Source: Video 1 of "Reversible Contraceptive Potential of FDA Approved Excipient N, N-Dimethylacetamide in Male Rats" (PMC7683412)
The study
The authors inject male Sprague Dawley rats intraperitoneally with the solvent N,N-dimethylacetamide (DMA) or with PBS once a week for 8 weeks, leave them 8 weeks without injections, and then examine testis, epididymis and sperm.

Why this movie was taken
It is the PBS control, to be compared with a second video from the DMA recovery group. The file has no descriptive caption; the treatment comes from the main text, which lists Video 1 as PBS. The caudal epididymis was cut and punctured, and spermatozoa were allowed to swim out into HTF medium for 10 min at 37°C, then collected and measured with a computer-assisted sperm analyser (Hamilton) for count and percentage motility. The movie is presumably from this analyser. It is a single greyscale field with bright objects on a dark background; no fluorescent marker or stain is mentioned. 57 frames, 640 by 480 pixels; no scale bar, clock or frame interval is given.

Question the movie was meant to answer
How many of the spermatozoa in the field move, and how do they move?

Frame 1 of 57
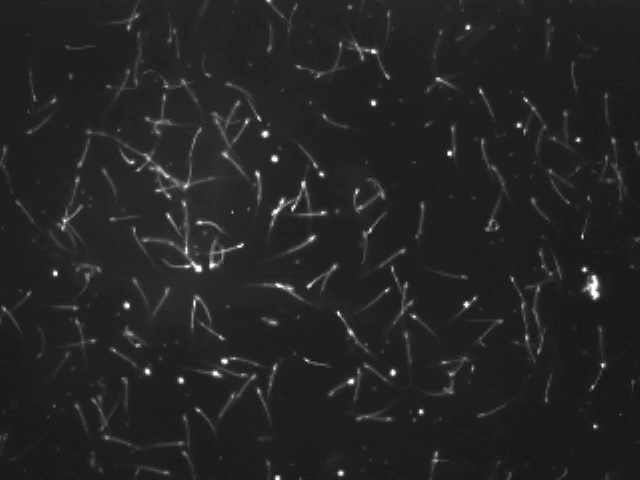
These are mature spermatozoa from the cauda epididymis of a PBS-injected rat, released into HTF medium. Each cell has a hooked head and a very long flagellum, in which dynein motors slide the axonemal microtubules to make the tail bend. Stiff outer dense fibres and a mitochondrial sheath surround the axoneme in the midpiece. In the cauda, rat sperm are known to be stored almost immotile; dilution into medium containing bicarbonate and calcium raises cAMP and switches on the beat. The control shows how many cells swim, and how well, without DMA. Eight weeks without injections roughly covers one rat spermatogenic cycle plus part of epididymal transit, so the comparison tests recovery.

Here well over a hundred sperm are dispersed and point in all directions, so they have separated well from the epididymal fluid, apart from some crossings and small clusters. Many show one bright end, probably the head, and a shaft that fades as the thinner principal piece scatters less light or leaves focus. Most are straight or gently bent, while a few are sharply hooked or looped, which could be a large bend of the beat or a fixed tail defect. The compact bright round bodies lack visible tails and may be other cells or debris. One frame cannot show which sperm are motile.

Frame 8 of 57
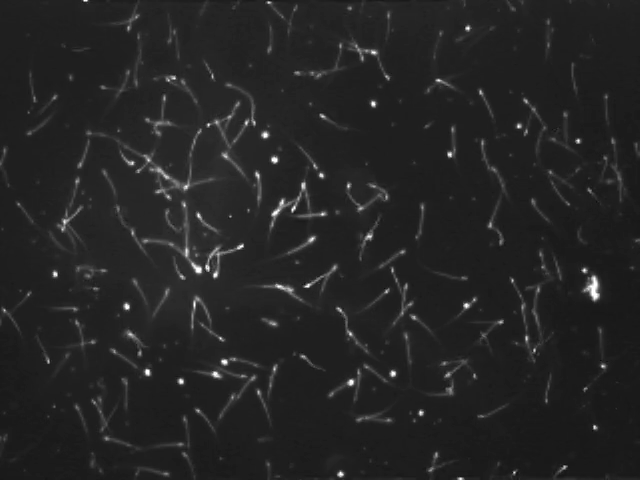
A minority of the sperm are actively beating, while most keep the same position and shape. In the beating cells, the flagellum bends one way and then the other, as expected when dynein activity alternates between opposite sides of the axoneme. Near the bright cluster, one tail flips its curvature and its bright end sweeps by roughly a third of the visible shaft, while a neighbouring straight cell curls into a C. Another sperm swings its head end from side to side as its shaft bends into a deep arc. At least one looped cell opens into a hook, so its loop was a transient bend of the beat rather than a fixed tail defect; the loop beside the bright round body instead opens into two crossing shafts, probably two sperm.

Net progress is small so far, about a tenth of a visible shaft in a typical mover. That need not mean the heads are stuck: many of these cells have gone through less than one full beat, and the head's sideways swing is larger than any forward step. Cells that stayed still are not necessarily dead, because this interval is short and of unknown duration.

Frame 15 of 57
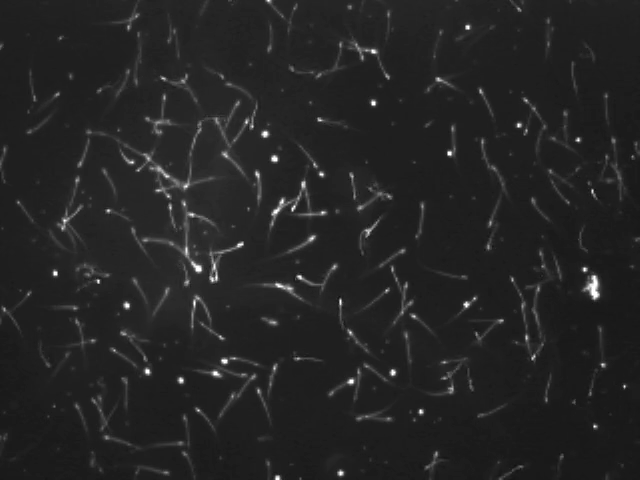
The beating minority keeps cycling through bends, and its strokes are large. Left of the crossed sperm at mid-field, one cell tightens from a hook into a near-closed C, then uncurls until almost straight. By the bright round body, two sperm close into a loop and reopen into a V, and another hooked end further off straightens. Such reversible curling means these shafts are not permanently kinked, as expected if microtubule sliding switches between sides of the axoneme.

The beats now add up to forward travel. In the touching pair just below mid-field, one cell arcs and its bright end lifts; the bright end has also moved on by about a third of the visible shaft since the start, drawing the fading end along its still neighbour. Typical movers have advanced about a quarter of a shaft, in different directions and mostly with the bright end, probably the head, in front, so they swim rather than drift. The head zigzags because each bend swings it sideways. I suspect the visible shafts are mainly midpieces, with much of the principal piece too faint to see. Most cells still hold their shape and place.

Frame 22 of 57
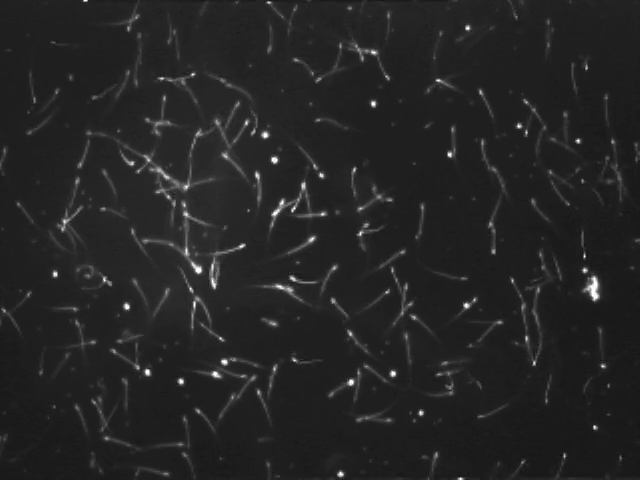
The motile sperm keep beating and most inch forward, but not equally. In the cell right of the crossed pairs, the shaft goes from arched to hooked, then bows the opposite way while its bright end barely advances; it may be partly held by the still sperm it crosses. Another, below mid-field, sags, arches, flattens and sags again, roughly one full bend cycle in about eight frames, and its trailing end has drawn clear of the neighbour it touched. The typical mover has now covered about a third of its visible shaft.

Beside the bright round body, one sperm straightens from a hook and tilts, its bright end leading; a wide swing adds to its shift, so the step in this interval alone is uncertain.

Near the left edge, a blurred tangle resolves into a spiral and two beating sperm whose bright ends converge beyond it. The spiral stays where it is while those two advance away, so their heads are not its head. If the spiral is a sperm, its tail is coiled, perhaps from osmotic stress or a structural fault. The majority remain still.

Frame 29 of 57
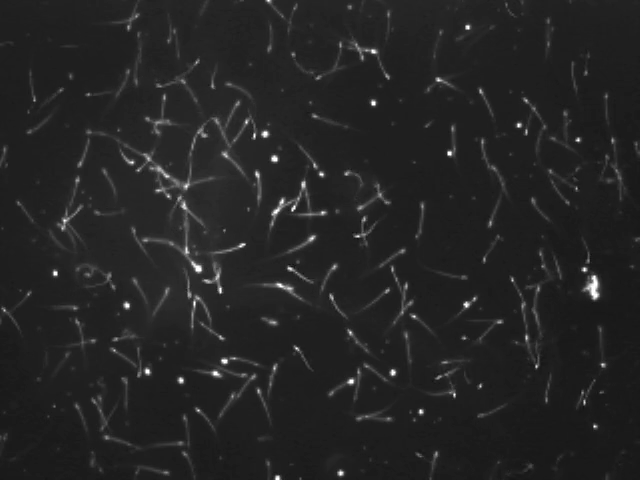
The motile sperm are still driving bend reversals, mostly on differing rhythms and while heading different ways, so these axonemes generate their own beats rather than being rocked by a shared current. Right of mid-field, beside the small crossed group, one shaft goes from gently bowed to straight, then curls the opposite way into a hook. The cell below mid-field runs through another sag, straightening and shallow arch, while a fainter arched cell farther up only flattens slowly. Dynein output or resistance at the chamber surface probably differs between them.

Other cells pivot: one near the lower middle swings from nearly horizontal to steeply tilted, a turn much larger than its small forward step. By the bright round body, two sperm lie along each other and then part as one bright end hooks sideways; both bright ends now lie well beyond where they began, so this pair is advancing too. Typical movers have covered about half a visible shaft since the start.

The coiled tail near the left edge remains coiled while two swimming sperm cross just beyond it. Unlike the transient loops, it is more likely a persistent defect. Most sperm remain still.

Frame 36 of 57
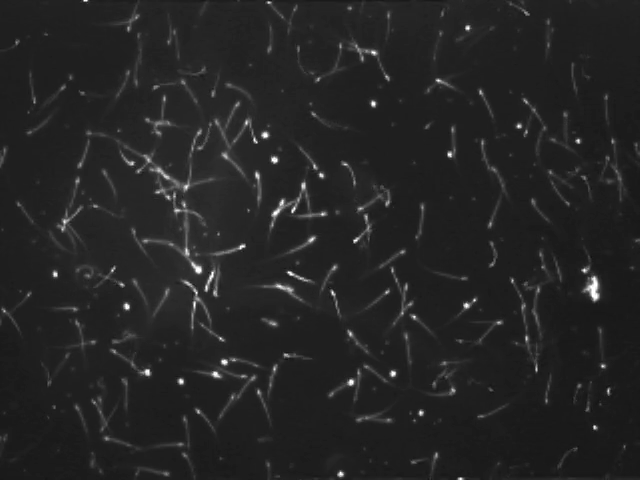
The beating sperm complete more bend reversals, and the return strokes show that these are self-driven oscillations. The lower-middle cell that had pivoted to a steep tilt now bows and swings back to nearly horizontal, its bright end slightly farther on. Its swing takes clearly longer than that of the cell below mid-field, so beat rate varies from cell to cell. Beside the crossed group right of mid-field, the hooked shaft straightens, turns upright and bows the other way, consistent with dynein force alternating across the axoneme.

By the bright round body, the two sperm cross, close into a loop and then separate into two side-by-side shafts. The tall arch near the top of the crossed group likewise breaks into a still shaft and a neighbour swinging away.

Near the left edge the coil persists, while the two sperm leaving it form a small cross as their bright ends point apart. Most sperm still do not move. The clear beaters continue to gain ground bright end first, a little over half a visible shaft since the start in a typical cell, while their still neighbours have not shifted.

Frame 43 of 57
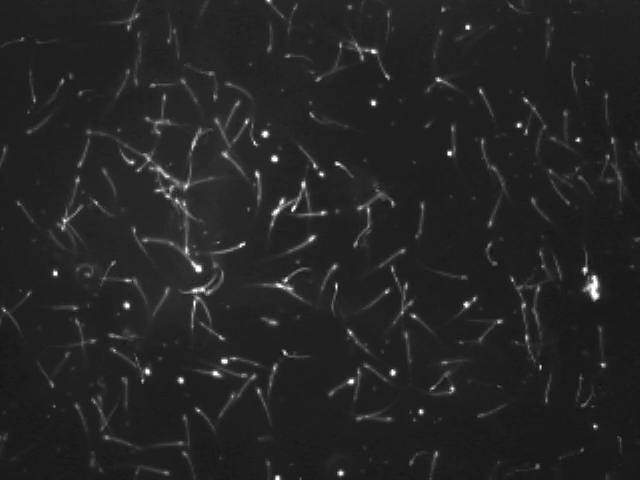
Two neighbouring motile sperm now swing together. Below the bright round body, the side-by-side shafts meet at their upper ends, then bow and sweep their bright ends the same way. Touching tails or the fluid each moves could couple their beats; matching phases by chance is also possible.

The cell below mid-field goes from sag to arch in about four frames, while its two ends tilt in opposite directions, as when active dynein switches sides of the axoneme. Its strokes are uneven, though: its arches so far come about 10 to 14 frames apart. If the analyser recorded at 60 frames per second, this cell beats roughly 4 to 6 times per second; an alternating one-line shift between frames suggests separated video fields and so that rate, but no clock confirms it. Beside the crossed group, the arched shaft tightens, straightens and bows again, its bright end moving on by about a quarter of the visible shaft.

Near the left edge, the small cross opens as its two sperm swim farther from the coil. Most sperm remain still, but typical beaters have now advanced about three-quarters of a visible shaft.

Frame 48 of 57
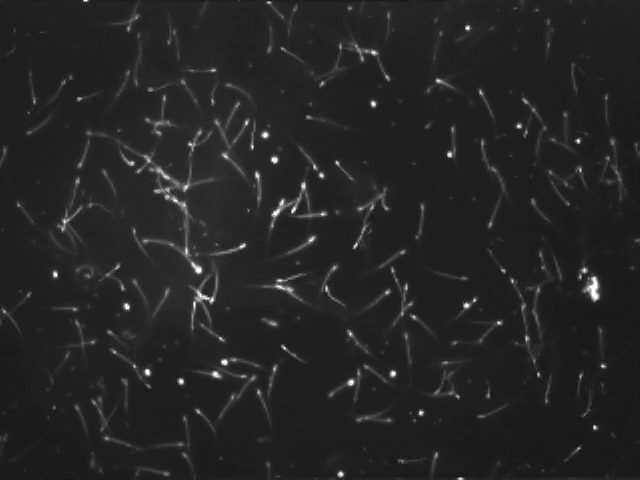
The motile sperm are on the unbending part of their stroke in several places, but not all in step. Beside the crossed group, a hooked cell straightens within about two frames and then stays nearly straight, as does a bent cell above it, while the curled end of the adjacent group tightens before lifting again. In rodent sperm, bends can stall briefly before dynein on the opposite side takes over, so such pauses are probably normal; bending in depth would look similar. Such pauses help explain why the beats are uneven, and they make any rate taken from a single half stroke unreliable.

The pair below the bright round body falls out of step: one shaft swings steeply upright, its bright end parting from its neighbour's, then bows back. Any coupling is therefore weak or brief. Farther right, another sperm reverses from a gentle arch to a bend the other way; it began against a still shaft and has since travelled more than a visible length bright end first, reaching another still sperm. The coil persists, and most sperm remain still.

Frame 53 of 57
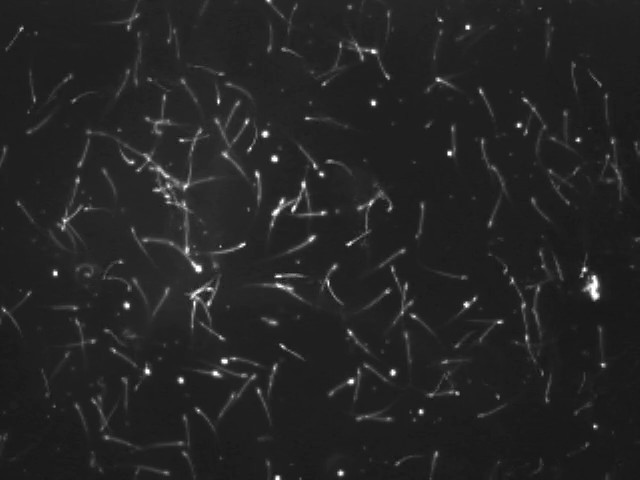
The sperm beside the crossed group starts a new bend after its near-straight pause, so the pause was a stall between strokes, not the end of its beating. It begins to curve about two frames in and is clearly arched by the end, with only a small shift of its bright end. In the adjacent group, the free end curls over. Below it, two sperm lying end to end in a straight line become sharply angled as each bends its own way; their bright ends face opposite directions, and they had crossed earlier before swimming apart.

Above the main tangle, a short arched sperm flattens and ends up lying across the upright shaft, its bright end displaced by about a third of its visible length. Straightening explains part of this, but the same cell has been working its way across the crossed shafts since the start, so it is progressing.

Near the upper-left corner, a sperm brightens after briefly fading as it curled. It is not new: its bright end first showed at the edge of the field around frame 13 and its shaft followed, so it swam in, and the fading was probably a bend out of focus. The coil persists and most sperm stay still.

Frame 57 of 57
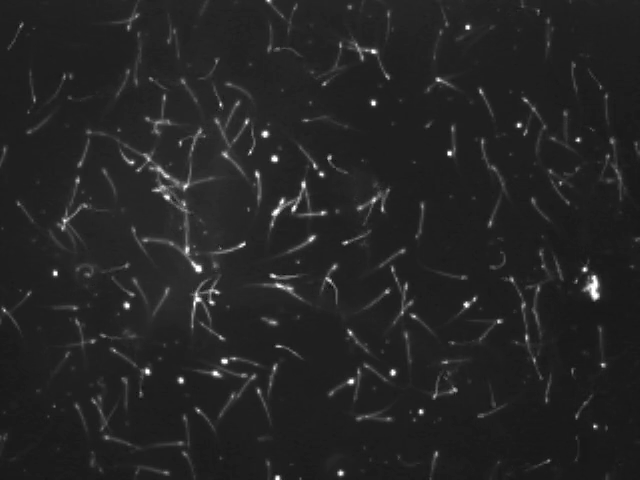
The motile sperm are still alternating bends as the movie ends. Beside the crossed group, the arched cell straightens, then hooks the opposite way with its bright end nearly fixed during the stroke: another half-cycle in about four frames, consistent with dynein activity switching sides of the axoneme. Above, a gently bowed sperm sags, curls tightly and swings upright.

In the adjacent group, the two sperm that met end to end separate, leaving one lying straight and alone. The cell across the upright shaft bends one end down with little advance, and the upper-left sperm only tilts; four frames are less than half a typical beat, too short to show much travel. The coil persists.

Overall, a minority of these control sperm visibly beat, and nearly all of the tracked ones end up displaced, typically by about one visible shaft and in individual cells by a third to one and a half, while most sperm stay still. The cell beside the crossed group has moved more than a shaft length. Incomplete activation, surface attachment or loss of viability could explain the still cells; this brief field cannot separate them or establish the sample's motility.

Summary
These are cauda epididymal rat sperm diluted into HTF medium. From other work, bicarbonate raises cAMP and speeds the flagellar beat (shown in mouse and human sperm, PMC2991337): dynein slides axonemal microtubules on alternating sides, while outer dense fibres stiffen the tail.

From frames 1 to 57 a minority bend and reverse; most keep their shape and place. Hooks open into arcs (frames 8–15), return strokes follow (22–36), and one sperm pauses nearly straight around frame 48 and bends again by 53. A coiled tail, overlapped at first by two swimmers that then leave it, persists to the end.

The beating sperm also swim. Their bright, probable head ends zigzag forward steadily, covering about a tenth of a visible shaft by frame 8, half by frame 29 and typically one whole shaft by frame 57 (range about a third to one and a half). They head in different directions while still neighbours do not shift, so this is swimming rather than bulk flow. One sperm enters at the upper left around frame 13.

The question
Partly answered. About 40 to 45 sperm move, against roughly 115 to 170 still shafts (overlaps make this uncertain), so about a fifth to just over a quarter are motile. Frames 1, 29 and 57 show it best: most shafts coincide while the movers are displaced. They make large side-to-side bends and head swings, with one beat in about 11 frames (9 to 17 in most cells with a clear rhythm) and net progress of about a fifth of a shaft per beat. None crosses the field. Real speed and frequency need a clock and scale; at 60 frames per second, a guess, this would be about 5 beats per second.

The second video, from the DMA recovery group, shows no deficit by the same measures: about twice as many moving bodies, beating about every 6 frames. One field per group says nothing statistical; recovery needs replicate animals.

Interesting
1. The control sperm beat about half as often per frame as those in the DMA recovery field, yet go farther per beat. If both were recorded at the same rate, the control field may have been cooler, less activated, or measured at a different time after release. The difference is clear in these two clips, but its cause and whether it holds between animals are unknown. Record both groups at one clocked rate, stage temperature and time after release, with and without added bicarbonate or a cAMP analogue.

2. Non-beating sperm hold position and angle almost exactly from frame 1 to 57. This does not show that they adhere, because cells this long would barely diffuse in so short a clip. They could be stuck, quiescent or dead. Apply gentle flow to test adhesion, use a live/dead stain, and record again later or after a cAMP analogue.

3. One tail stays coiled while nearby loops open, suggesting a structural fault or osmotic damage, although preparation could cause it. Persistence is clear, but whether it is a single cell is only probable. Image it at high magnification, measure medium osmolality, count coiled tails in both groups, and examine the axoneme and midpiece by electron microscopy.

